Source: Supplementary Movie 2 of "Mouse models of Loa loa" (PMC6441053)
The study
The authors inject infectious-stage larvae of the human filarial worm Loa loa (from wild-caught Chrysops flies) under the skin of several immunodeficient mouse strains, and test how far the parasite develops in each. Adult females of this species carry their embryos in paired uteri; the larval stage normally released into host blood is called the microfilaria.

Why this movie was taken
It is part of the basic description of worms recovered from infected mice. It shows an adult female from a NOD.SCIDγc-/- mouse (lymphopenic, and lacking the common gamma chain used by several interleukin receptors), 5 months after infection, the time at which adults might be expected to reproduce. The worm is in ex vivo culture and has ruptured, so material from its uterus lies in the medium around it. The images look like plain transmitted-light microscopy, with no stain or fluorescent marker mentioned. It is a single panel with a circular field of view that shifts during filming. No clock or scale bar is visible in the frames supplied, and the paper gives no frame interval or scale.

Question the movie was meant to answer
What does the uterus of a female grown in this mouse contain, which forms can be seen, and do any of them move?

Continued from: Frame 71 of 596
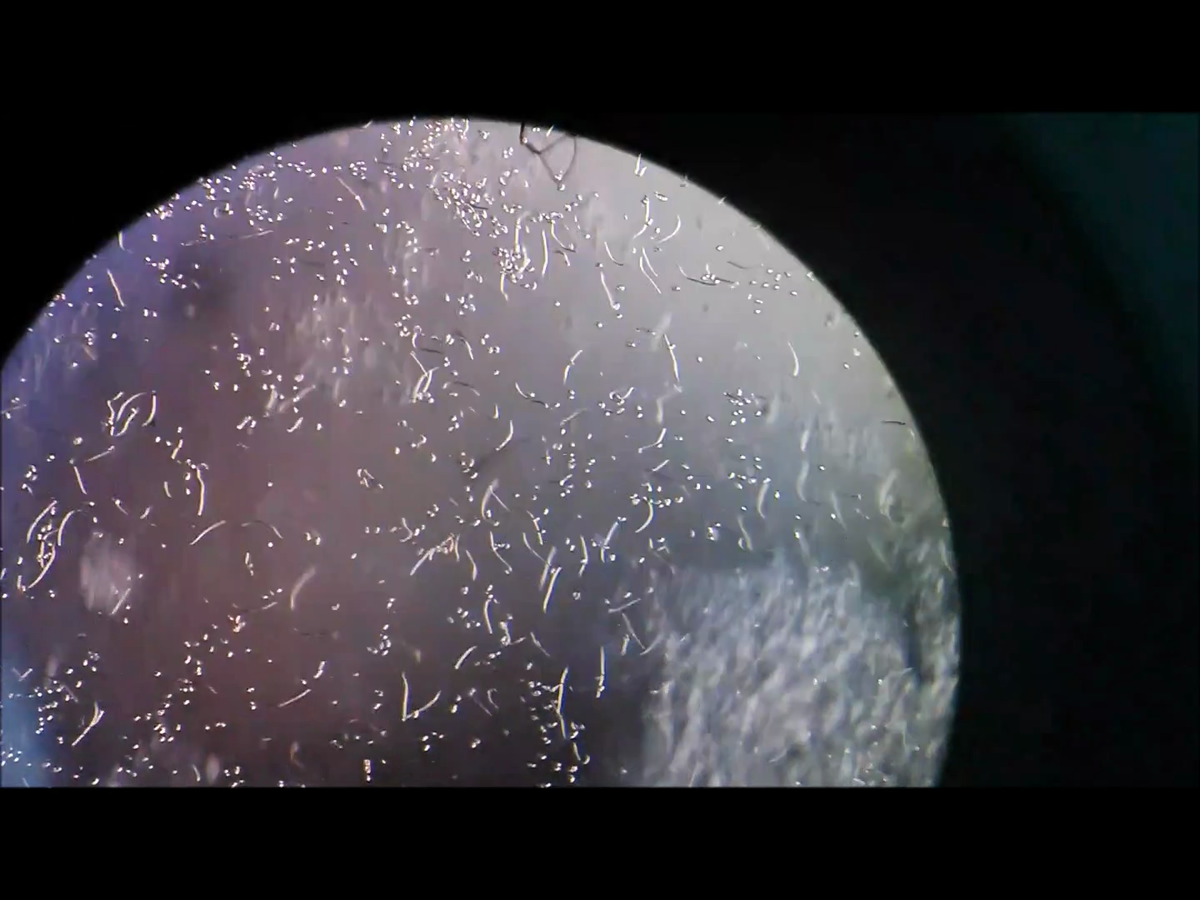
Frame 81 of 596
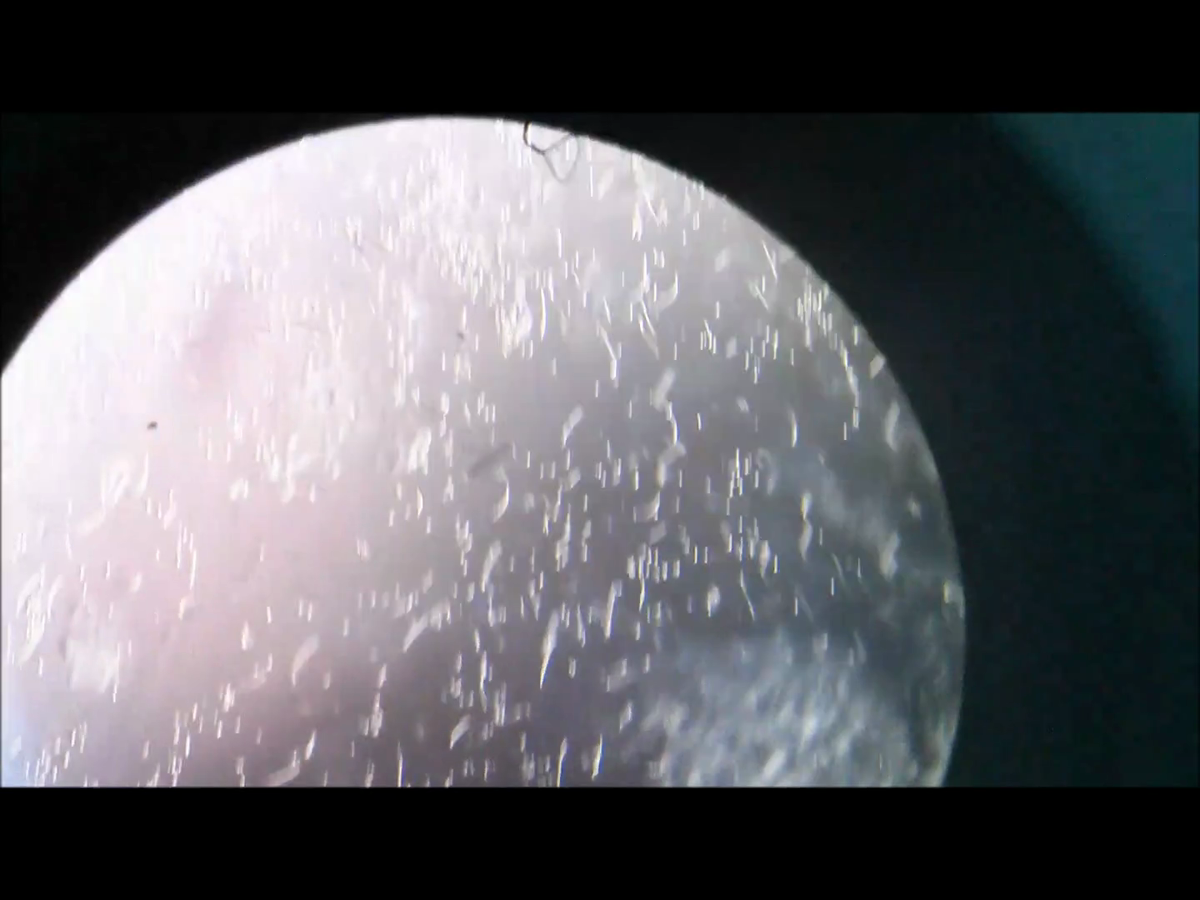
The spilled brood is being carried along as one sheet, and this shift is not swimming. Eggs, larvae and the dense mass all move the same way by about the same amount while the edge of the field stays put, as when a dish is moved. By the end even eggs, which have no means of moving, are drawn into parallel streaks, so the elongated, smeared larvae in this frame say nothing about thrashing.

Before the streaking takes over, one slanted, almost straight larva among the scattered eggs on the left side of the spill shortens into a small hooked arc, and the thin larva beside it seems to bow more strongly. Nearby eggs look compact again at that moment, so both are probably flexing their own body-wall muscles. The cluster of curved larvae close by travels with the eggs but keeps its bends, so the mixture of active and inactive larvae persists through the disturbance, with no sign that movement roused the still ones.

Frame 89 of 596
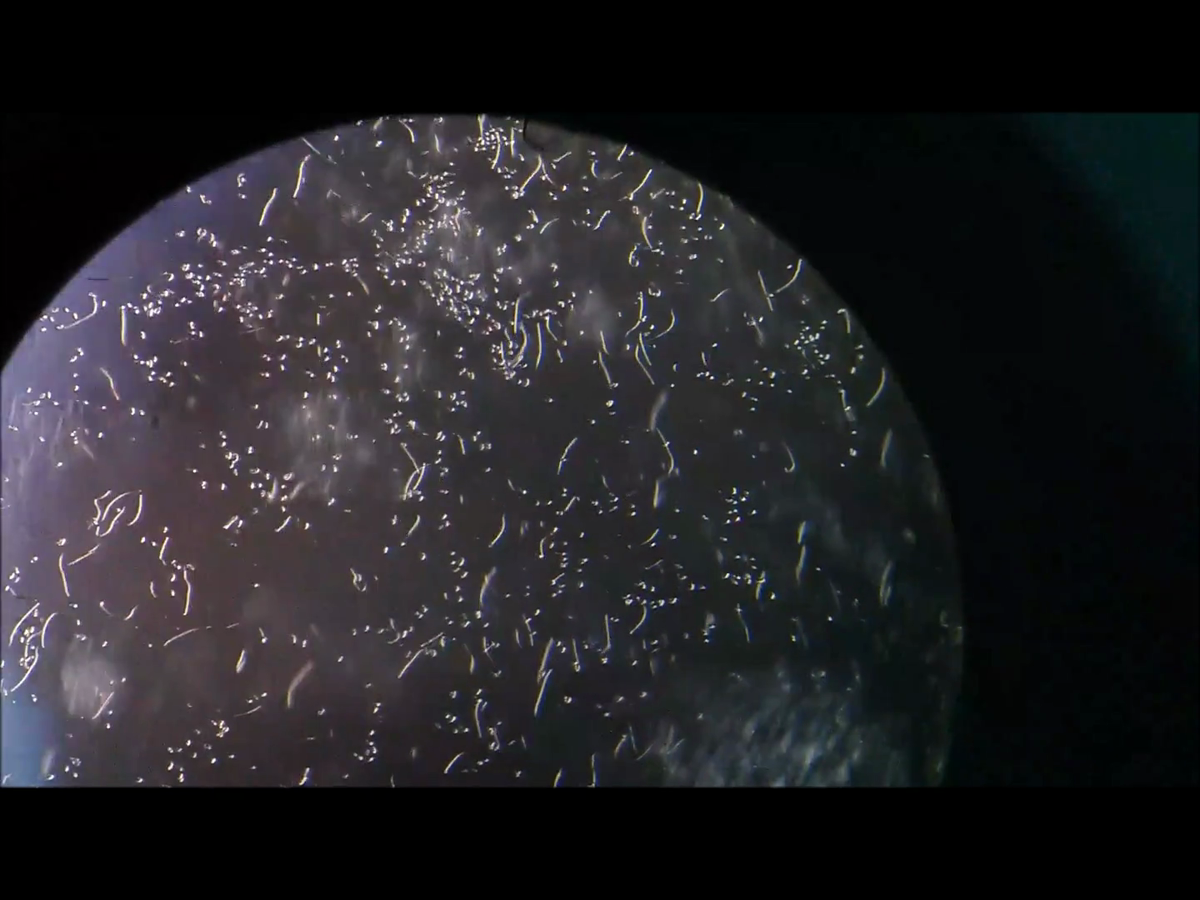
A larva uncurls as the spilled brood comes to rest. Just below a crossed group of larvae near the centre, it first appears bent almost into a closed ring, then opens to a C and finally a shallow S, while the eggs around it stay in place. Its body-wall muscles are probably still working, and the bulk movement just before did not stop it.

As the streaks collapse, eggs reappear as compact bodies, confirming that they had been smeared by bulk motion. Egg clusters then hold their arrangement, as do the looped group of larvae at the left and the crossed group near the centre, so active and still larvae again lie side by side.

When the light turns oblique, some crosswise larvae fade while steeper ones shine, so the number of bright larvae cannot be used to count live ones. Many compact bodies show as paired glints, probably opposite edges of one egg, so bright points could also overcount eggs. Diffuse pale patches between sharp eggs are probably clumped uterine material at another depth, supporting a layered spill.

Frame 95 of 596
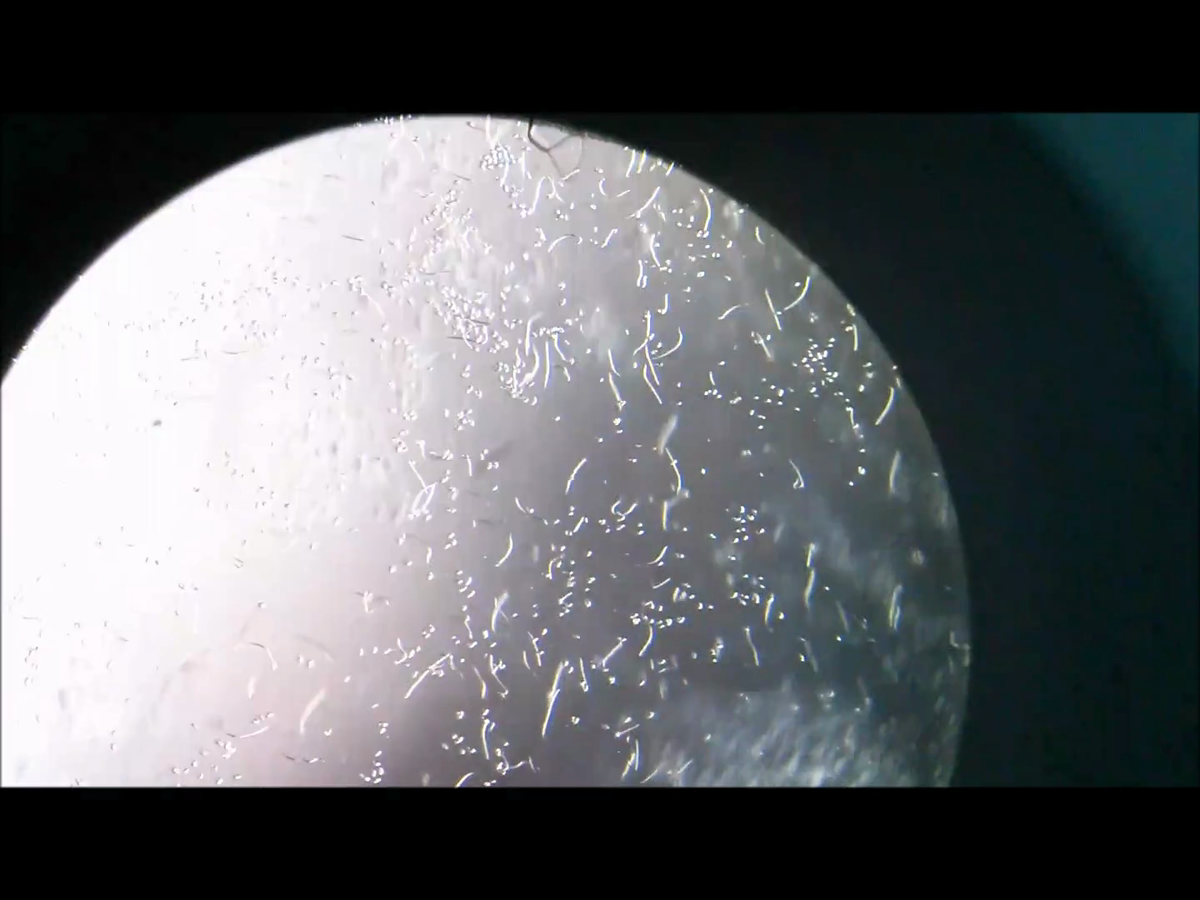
At least two larvae change posture while the eggs beside them keep their spacing. Early in the interval, eggs and larvae shift together by a small, equal amount, as when the dish is nudged. The larva that had uncurled near the centre then lies almost straight and slides lengthwise toward an egg. Lower in the spill, another bends in its middle and swings its upper half from upright to slanting, next to a curved larva that holds its arc throughout. Muscle contraction explains this better than flow, which would move both neighbours.

The looped group at the left keeps its folds until glare hides it, so the mixture of active and still larvae persists.

The returning light also adds to the census of the uterine contents. Crosswise larvae, barely visible under oblique light, appear as thin dark threads among the eggs, so counting only bright larvae misses some microfilariae. The pale patch among the eggs takes on a relief of closely packed small bodies, which favours clumped eggs or embryos slightly out of focus. Eggs and larvae lost in the brightest area have been washed out and give no sign of having left.

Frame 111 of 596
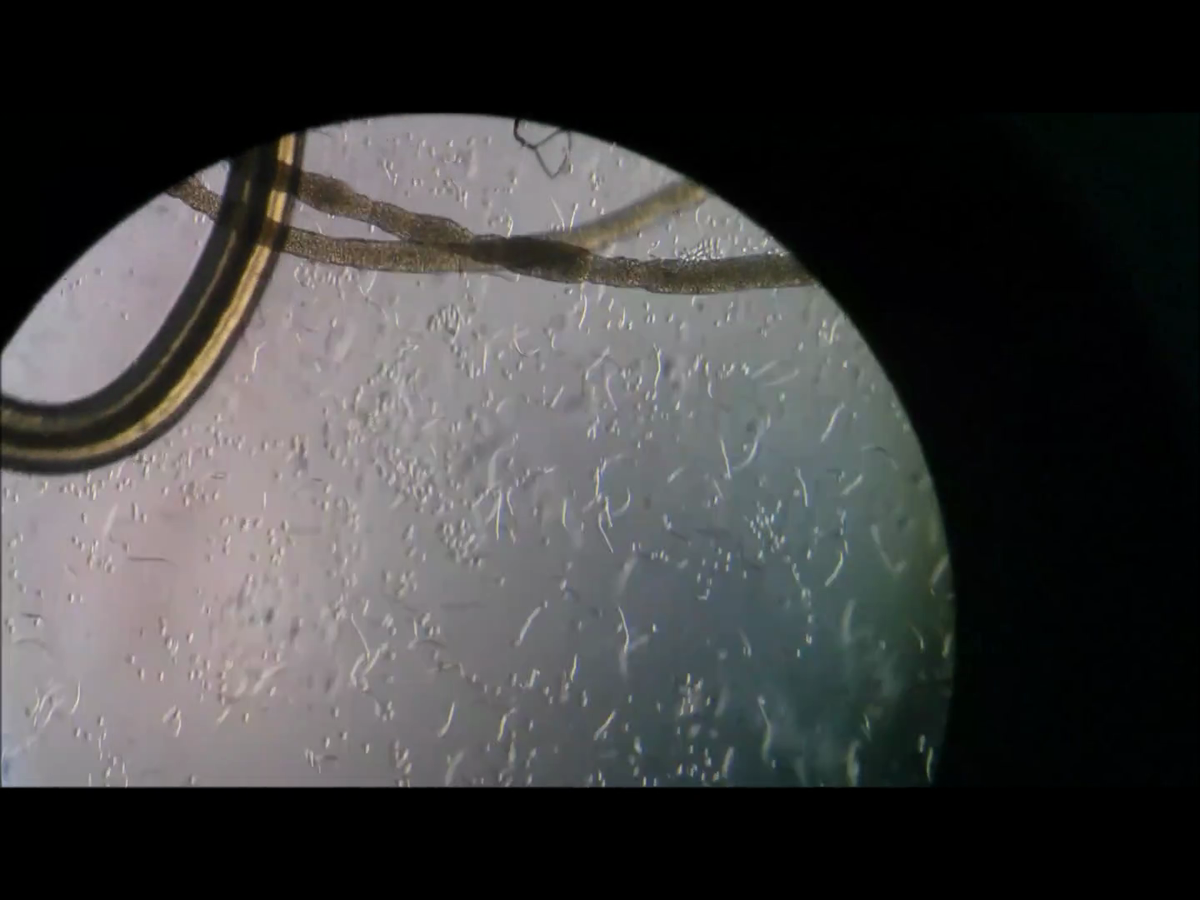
The ruptured female herself now comes into view beside her brood, and she appears to have lost part of her internal tubing along with its contents. The broad, smooth-edged, lengthwise-banded tube is probably her body, still held in outline by cuticle and body wall. The two thinner, granular tubes that cross beside it swell and narrow along their length, and look packed. They are probably extruded uteri or ovaries, although gut cannot be excluded. Body and probable reproductive tract both seem to be present.

Few eggs or larvae lie inside the body's curve, while many lie outside it, so the body may have acted as a barrier to the spill; the rupture itself is not visible.

Most of the entry is a shift of view, but body and tubes do not keep exact pace with the brood: the tubes slide up to a tight egg cluster and then draw back from it while that cluster holds its shape. She or attached tissue may be pulling them, although refocusing on a higher plane could exaggerate it. The body keeps its bend, so the adult shows no clear active bending. The changing sharpness of eggs reflects refocusing.

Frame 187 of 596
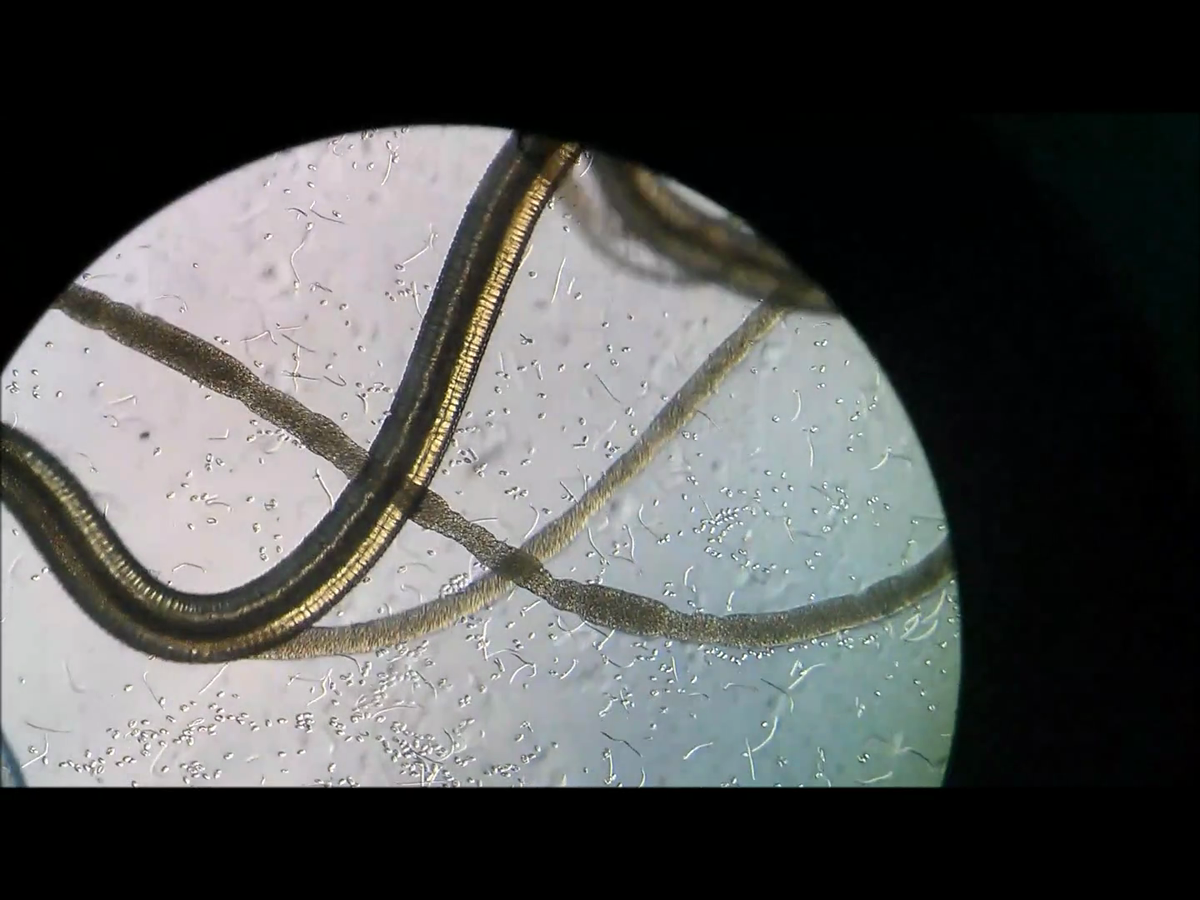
The female herself is now moving, probably by contracting her own longitudinal body-wall muscles, so she seems to have survived her rupture, at least in part. Much of the shift comes from a moving view, but her body also changes shape: one arm straightens and leans while the other lifts, turning the open curve into a deep trough through a shallow S. She also shifts relative to nearby eggs and sweeps across one extruded tube. Fluid drag or tugging could contribute.

The tubes go from a shallow overlap to a wide cross, probably pulled passively, since no contraction travels along them. Sharper focus shows them packed with grains finer than the free eggs. In the related Brugia malayi, oocytes are under 5 micrometres across (PMC3101188), so these stretches may hold oocytes or very early embryos. Late on, a thick, blurred loop with pale strands beside it enters near the upright arm, probably more of her body moving above the plane of focus.

Larvae and eggs also lie inside the body's curve, so my idea that it acted as a barrier looks weak. There, a few small larvae refold between frames while neighbouring eggs keep their spacing, so some of the brood is still active.

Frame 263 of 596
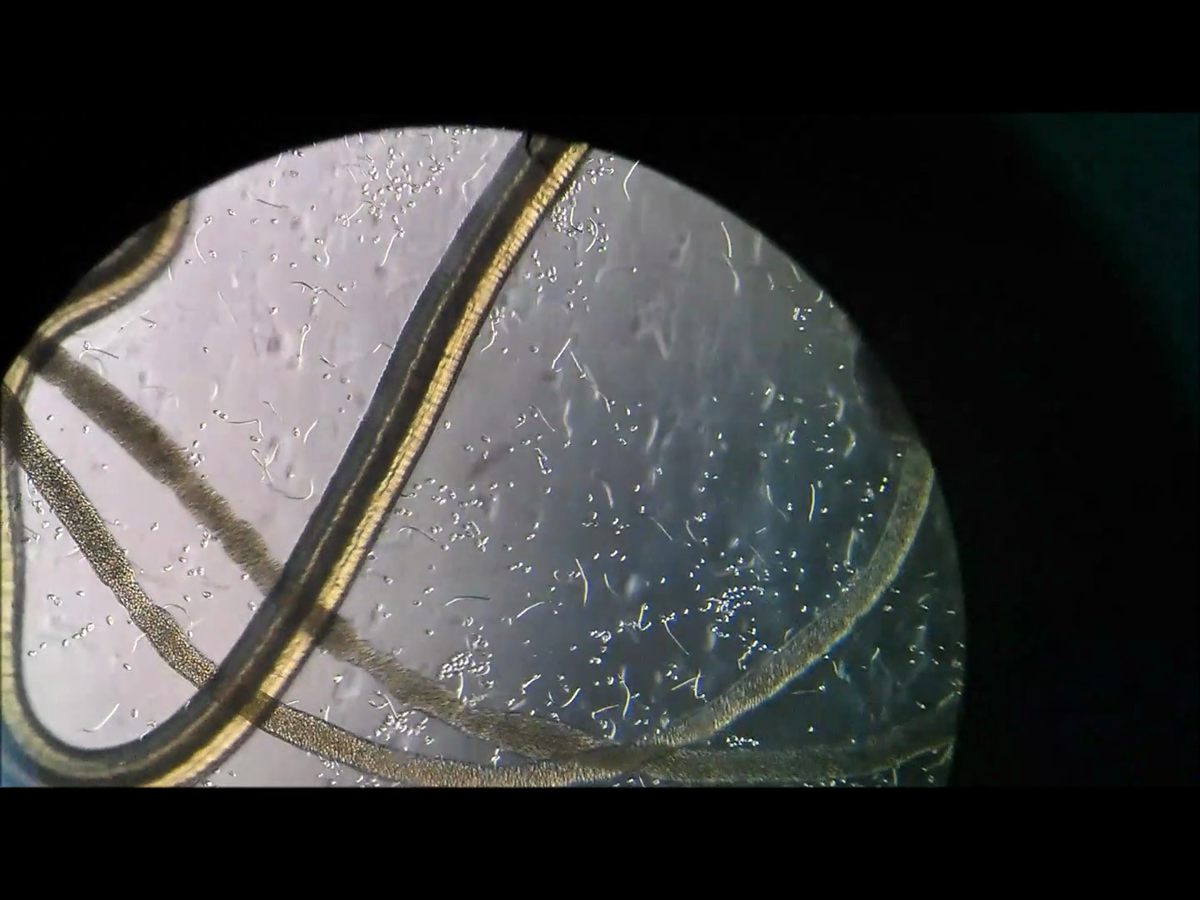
The female keeps reshaping her own body, and the spill stays nearly still around her, so her longitudinal body-wall muscles are probably still working despite the rupture. Her open trough tightens into a narrow U as the shallow arm swings upright and its upper part bends over. Early on, a thick blurred length curls into a ring, sweeps past trailing pale strands, and leaves, while another thick length briefly appears beyond her trough and withdraws. Both move much faster than her gradual bend. The ring is probably a free end of her above the plane of focus, and the strands fit tract hanging from it, though another worm is possible.

The extruded tubes slide beneath her, and their crossing moves away from her body. Their swellings stay put along each tube, so dragging explains this better than peristalsis. In sharp focus the grains inside still look finer than the free eggs, and no threadlike larvae show inside.

Within her curve, a long larva beside the crossed group bends from straight to a hook, and later one of the crossed larvae smears into a fan beside sharp eggs. Both are probably active.

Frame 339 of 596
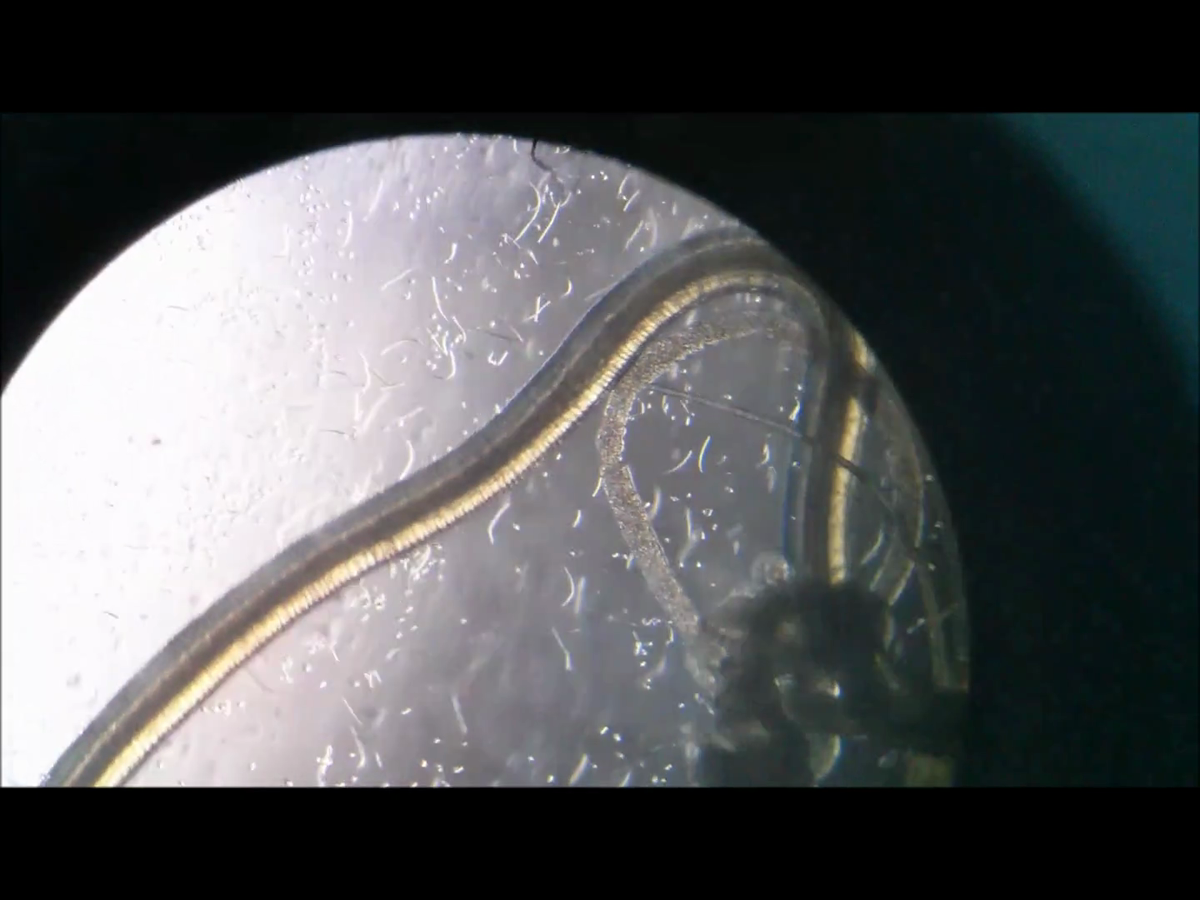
The female shows a free body end among her brood. It tapers to a rounded, hooked tip with no tissue trailing from it, sweeps down toward the larvae and over or under her straighter length, then pulls quickly away. A moving view adds to this, but the end moves relative to that length, so her body-wall muscles are probably still working. It is probably an intact tip of hers, at the end of the arm that had swung upright, although its link to her is out of view.

As the view then travels along her, she arches tightly and disappears into an opaque tangle, where one granular tube also ends. This could be near the rupture, with tract and clotted contents matted together, but adhering host tissue is also possible and no tear shows. Afterwards her arch and the tube change only slightly. The fine strand across the arch could be tissue or a fibre.

Out in the spill, one larva blurs beside sharp eggs, probably thrashing, while many neighbours keep their bends. Those fading late are lost to glare.

